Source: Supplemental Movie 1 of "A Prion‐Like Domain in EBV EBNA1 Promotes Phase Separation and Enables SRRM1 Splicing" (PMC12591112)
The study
The authors examine how EBNA1, a viral DNA-binding protein with a nuclear localization sequence, is organised inside human cells, which part of the protein matters for this, and which host proteins it interacts with.

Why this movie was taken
It is a photobleaching experiment (FRAP) on live HEK-293 cells transfected with a plasmid for full-length EBNA1 fused to EGFP. Green is EGFP-EBNA1, the only marker shown; there is no separate DNA or membrane stain. In FRAP, a laser bleaches a chosen small area and the fluorescence is then followed over time. The paper's live imaging was done on an LSM 900 Airyscan 2 confocal microscope. Single panel, 49 frames. Scale bar 5 µm. No clock is printed, and the frame interval, the moment of bleaching and the bleached position are not given for the file.

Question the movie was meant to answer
How does the EGFP-EBNA1 signal in a bleached area, and in the rest of the field, behave over time after bleaching?

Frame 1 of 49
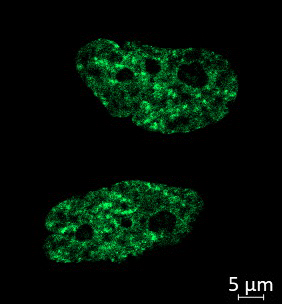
Two HEK-293 cells have imported EGFP-EBNA1 into their nuclei and hold nearly all of it there: the signal stops sharply at each nuclear border and the cytoplasm is essentially black, as expected for a protein with a nuclear localization sequence. In other work, EBNA1 binds viral oriP as a dimer through its C-terminal domain and tethers viral genomes to host chromosomes through Gly-Arg-rich N-terminal regions, so much of the pool here is probably associated with chromatin.

Inside each nucleus EBNA1 is unevenly concentrated, with small bright patches and short strands, some along the nuclear edge, set in a dimmer, continuous meshwork. Without a DNA stain, I cannot say whether these patches are dense chromatin, protein condensates or both. Several rounded compartments largely exclude EBNA1; they are most likely nucleoli, since both nuclei have them in various sizes, although one image alone cannot rule out a bleached spot.

I see no obvious bleach mark, so this is probably the starting distribution. Bleaching will permanently darken EGFP in one area, and any return of signal must then come mainly from unbleached EBNA1 moving in. Fast refilling would indicate a mobile, exchanging pool; persistent darkness would indicate stable binding. The unbleached nucleus can serve as a control for fading caused by imaging.

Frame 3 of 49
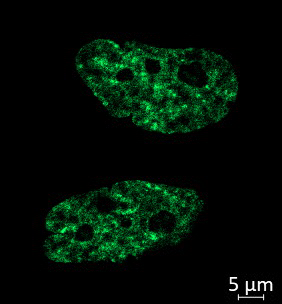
The laser has now bleached EGFP-EBNA1 in the lower nucleus: between frames 2 and 3, a roughly 4 µm area just inside the nuclear envelope, which held a bright EBNA1 patch, lost about four fifths of its signal, and its centre went at least as dark as a nucleolus. The protein has probably not left at once; its EGFP has been destroyed, so bleached EBNA1 should still occupy many of its sites there.

The loss is strongest in the spot but has no sharp edge. The curved EBNA1-rich strands right beside it kept their shape and most of their signal, although the nearer one dimmed by about a fifth, and a weak loss reaches about 4 µm from the centre. Some mobile EBNA1 may have crossed the beam and carried darkened EGFP outward, but stray laser light at the rim would look the same. The rest of this nucleus barely changed, so EBNA1 did not mix across the whole nucleus during the bleach, which hints that binding or crowding slows it. With the frame interval unknown, that remains tentative.

The upper nucleus keeps its pattern and brightness, as expected for a separate, unbleached pool. The rounded EBNA1-poor compartments were there before the bleach and did not change, which rules them out as the bleached spot and supports nucleoli.

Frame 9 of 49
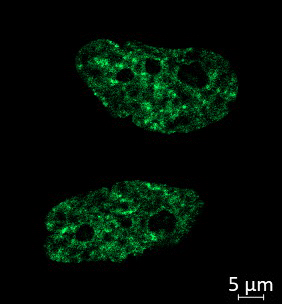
Unbleached EBNA1 is moving into the bleached area and replacing the darkened molecules. With imaging fade allowed for, signal there climbs from about one fifth of its pre-bleach level at frame 3 to about half at frame 9, most quickly over frames 3 to 5. The rim seems to refill slightly ahead of the centre at first, as expected if EBNA1 enters from the surrounding nucleoplasm. New synthesis or import should not refill one spot selectively, so the main source is probably EBNA1 from elsewhere in the same nucleus. Recovery is still incomplete: the area has about three quarters of the nuclear average brightness, although before bleaching it was well above that average. A substantial part of the local pool has therefore exchanged, but not yet most of it. Without the frame interval, I cannot give a rate in seconds.

The original bright patch is only a faint trace, at about two fifths of its former level, yet the trace lies at the old position. The dimmer meshwork within the spot has made up a similar share of its own loss, so nothing yet suggests that the patch exchanges more slowly. The strands beside the spot lose no further signal relative to the rest of the nucleus.

The nucleolus-like compartments stay dark while the spot refills, so mobile EBNA1 remains largely excluded from them. The upper nucleus keeps its pattern and loses about a tenth of its brightness, which measures the imaging fade.

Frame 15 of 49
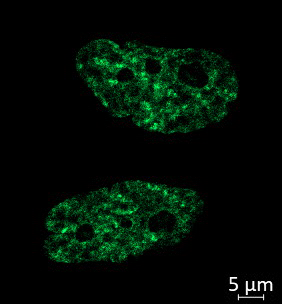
Unbleached EBNA1 keeps entering the bleached area, more slowly than at first but without a plateau. With fade allowed for, its signal rises from about half to nearly 70% of the pre-bleach level between frames 9 and 15, and half of what the laser removed had returned by about frame 12. The area now equals the average brightness of its nucleus, but that is not full recovery, because it was an EBNA1-rich region before bleaching.

The original bright patch is reappearing in its old place, from about 40% to 60% of its former level, and it again stands above the meshwork. Incoming EBNA1 is therefore filling not only the background but also the sites that concentrated it before. The patch and the meshwork within the spot recover at similar relative speeds, so this movie gives no sign that the patch holds EBNA1 more tightly.

The curved strands beside the spot, the bright patch next to the large nucleolus-like compartment and the main EBNA1-rich regions of the unbleached nucleus keep their places, with only fine-grained flicker. The return of the patch to the same position suggests that the sites are set by something that outlasts individual EBNA1 molecules, probably chromatin or other binding partners.

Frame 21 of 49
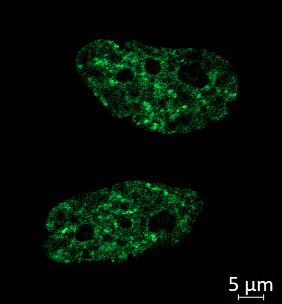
EBNA1 exchange in the bleached area continues more slowly. From frame 15 to frame 21 its fade-corrected signal rises from nearly 70% to about 75% of the pre-bleach level. Both nuclei fade together by about a further 5%, to some 80% of their starting brightness, which hides part of the rise.

The bleached patch is now clearly distinct again, about twice as bright as the nuclear average and at about 70% of its former level. Its contrast with the meshwork inside the spot is almost what it was before bleaching. The patch and the meshwork have therefore refilled in step, which would be expected if the same exchange limits both, with the patch simply offering more sites.

The EBNA1-rich strand bordering the area, the patch beside the large nucleolus-like compartment and the short strands along the nuclear edge all persist, as do the main concentrations in the unbleached nucleus. They do not visibly merge, round up or drift. This fits EBNA1 exchanging on a slow-moving scaffold, probably chromatin, more readily than freely coalescing droplets, although anchored or very small condensates remain possible.

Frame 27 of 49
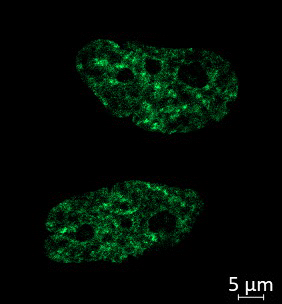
EBNA1 is still replacing bleached molecules in the spot. From frame 21 to frame 27 the fade-corrected signal rises from about 75% to a little over 80% of its pre-bleach level. A steady fade of about 5% in both nuclei nearly cancels this gain by eye, so the area looks almost unchanged.

The original patch keeps strengthening in place, from about 70% to nearly 80% of its former level. A pool with a large immobile fraction should have stalled well before this, so most EBNA1 in the patch as well as in the meshwork appears able to exchange on the timescale of the movie.

The curved strand beside the area brightens and dims between frames without a lasting trend, while keeping its place and outline. The patch beside the large nucleolus-like compartment and the main concentrations in the unbleached nucleus also persist. EBNA1-rich sites are therefore stable as locations even though the molecules in the bleached one have largely turned over.

The nucleolus-like compartments remain EBNA1-poor throughout, whereas some smaller gaps in the meshwork sharpen and blur from frame to frame. These are probably small chromatin movements or shifts through the focal plane, with detector noise contributing, rather than EBNA1 invading new territory.

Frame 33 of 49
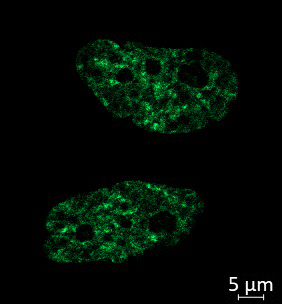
EBNA1 recovery in the bleached area is now slow but still moving upward, from a little over 80% to nearly 90% of the pre-bleach level between frames 27 and 33. The patch it held before bleaching stands out beside the curved strands again, in its original place, at nearly 90% of its former level. Mobile EBNA1 has therefore restored both the general background and most of the local enrichment. The scaffold that concentrates EBNA1 evidently survived the bleach and was not moved or emptied by it.

The curved strand, the patch beside the large nucleolus-like compartment and the short strands along the nuclear edge persist. In both nuclei, the gaps between EBNA1-rich regions look a little sharper in some frames, but this is within the earlier flicker. Because the unbleached nucleus varies in the same way, it is not a response to bleaching. The nucleolus-like compartments stay strongly depleted, so EBNA1 still has no visible net entry into them.

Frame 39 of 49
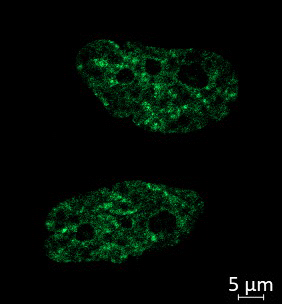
EBNA1 recovery approaches completion: from frame 33 to frame 39 the bleached area rises from nearly 90% to about 93% of its pre-bleach level once fade is allowed for. The original patch is prominent again in its old place and at a similar percentage of its former level, so any EBNA1 that stays bound without exchanging must be a small part of the pool there. The neighbouring curved strand looks more continuous at frame 39, but it has sharpened and blurred before, so this is not evidence of new EBNA1 binding there.

The unbleached nucleus dims steadily, by about 7% over these frames, while its EBNA1-rich patches keep their places and their contrast with the rest of the nucleus. The bleached nucleus fades at a similar rate outside the spot. Imaging fade therefore explains the dimming without any loss of EBNA1 from its sites.

Neighbouring patches a micrometre or so apart stay separate without visibly fusing, which continues to favour EBNA1 anchored to a scaffold, probably chromatin, over freely coalescing droplets.

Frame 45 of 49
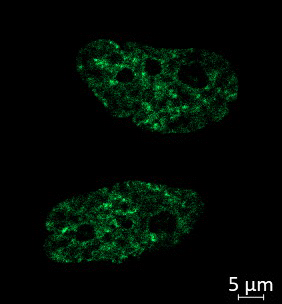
EBNA1 in the bleached area comes close to its pre-bleach level relative to the rest of its nucleus, rising from about 93% to roughly 95-100% over frames 39 to 45. The bright patch has regained, within flicker, the brightness relative to its nucleus that it had before bleaching, about three times the average. Nearly all the EBNA1 that can be followed there seems to have been replaced, while the site itself stayed where it was.

The curved strand beside the area, continuous at frame 39, is more broken by frame 45, although its brighter end stays in place. It has varied this way before and keeps its average share of the signal, so this is not evidence of EBNA1 unbinding. In the unbleached nucleus, the central patches remain in the same places with undiminished contrast, while the whole nucleus continues to fade slowly. This fits imaging loss rather than release of EBNA1 from the patches.

The nucleolus-like compartments stay depleted, and the EBNA1-rich sites neither drift appreciably nor merge, so the lasting, probably chromatin-linked arrangement still holds.

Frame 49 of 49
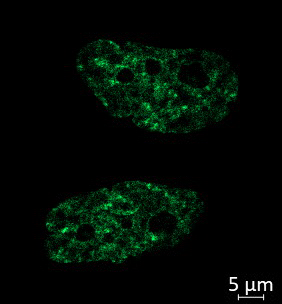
EBNA1 ends the movie with the bleached area restored. Over frames 45 to 49 its signal stays within flicker of the pre-bleach level relative to the rest of the nucleus, so a plateau is plausible only now, and five frames are too few to prove it. The patch has re-formed at its original position to within about 0.2 µm. The curved strand beside it looks continuous again after appearing broken at frame 45. This reversal supports reading its changes as flicker or small movements rather than binding and release.

Both nuclei have lost about 40% of their starting brightness at similar rates, so absolute brightness in the spot has not returned; the recovery is relative. One oddity limits how far to take the full recovery. The whole bleached nucleus fell about 11% relative to the unbleached one and has regained that difference, which mixing within the imaged plane alone cannot do. EBNA1 from above or below that plane, a slight difference in fading, or some reversible darkening of EGFP, which is known to distort FRAP (PMC4169462), could contribute.

The EBNA1-rich sites and depleted nucleolus-like compartments persist in both nuclei. A largely mobile EBNA1 pool has refilled a bleached region and rebuilt its pattern on an arrangement that outlasts the molecules. Chromatin is probably the scaffold, but condensates anchored to chromatin could behave alike: in other work, classical FRAP failed to separate phase separation from binding to clustered sites (PMC9758202).

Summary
EBNA1 is concentrated in the nuclei of two HEK-293 cells, in patches and strands set within a dimmer meshwork and largely excluded from nucleolus-like compartments. Between frames 2 and 3 the laser darkened a roughly 4 µm area of the lower nucleus, removing about four fifths of its signal, including a bright patch. Unbleached EBNA1 moved in, fastest over frames 3 to 5 and then ever more slowly. Relative to the rest of the nucleus, the area regained about half its pre-bleach level by frame 9, about 75% by frame 21, nearly 90% by frame 33 and essentially all by frames 44 to 49. The bright patch faintly reappeared by frame 9, stood out again by frames 15 to 21 and was fully re-formed in the same place by the end. EBNA1-rich sites kept their places in both nuclei, so molecules exchange within a lasting arrangement, probably organised by chromatin.

Both nuclei faded by about 40% over the movie. By eye this fade hides the later recovery, which can look like a plateau from frame 9 onward.

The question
The movie answers this well for the signal, and partly for the mechanism. EGFP-EBNA1 in the bleached area recovers gradually and almost completely; half of the lost signal is back by about frame 12, some nine frames after the bleach. Elsewhere, both nuclei keep their pattern and fade together. EBNA1 is therefore largely mobile, and any stably bound fraction is small, probably about a tenth or less. This is one spot in one nucleus, and the time in seconds is unknown. The apparent full recovery may include EBNA1 from outside the imaged plane or reversible EGFP darkening, which is known to distort FRAP (PMC4169462). The movie cannot tell chromatin binding from condensates anchored to chromatin; in other work, classical FRAP failed to separate phase separation from binding to clustered sites (PMC9758202).

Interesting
1. EBNA1 rebuilds the bleached patch at its original position, and the patch refills in step with the meshwork around it (frames 9, 15, 21, 33 and 49). The site seems to outlast its molecules and to differ from the meshwork mainly in how many EBNA1 molecules it holds, not in how tightly. Confidence is high for the re-formation, moderate for the equal speeds, because the patch lay at the deeply bleached centre. Test: bleach patches and meshwork separately with a chromatin marker and many repeats, and half-bleach single patches to look for internal mixing.

2. EBNA1 stays depleted from nucleolus-like compartments even while exchanging elsewhere. It may lack retained binding sites there, or be kept out by nucleolar material. The depletion is clear, but the compartments' identity is only probable. Test: co-image a nucleolar marker, compare EGFP alone, and examine EBNA1 lacking its Gly-Arg-rich regions.

3. EBNA1 forms persistent short strands along parts of the nuclear edge in both nuclei. They could mark peripheral chromatin or folds of the envelope. Persistence is fairly certain, the cause is not. Test: label DNA and lamin, take z-stacks, and bleach the edge strands.

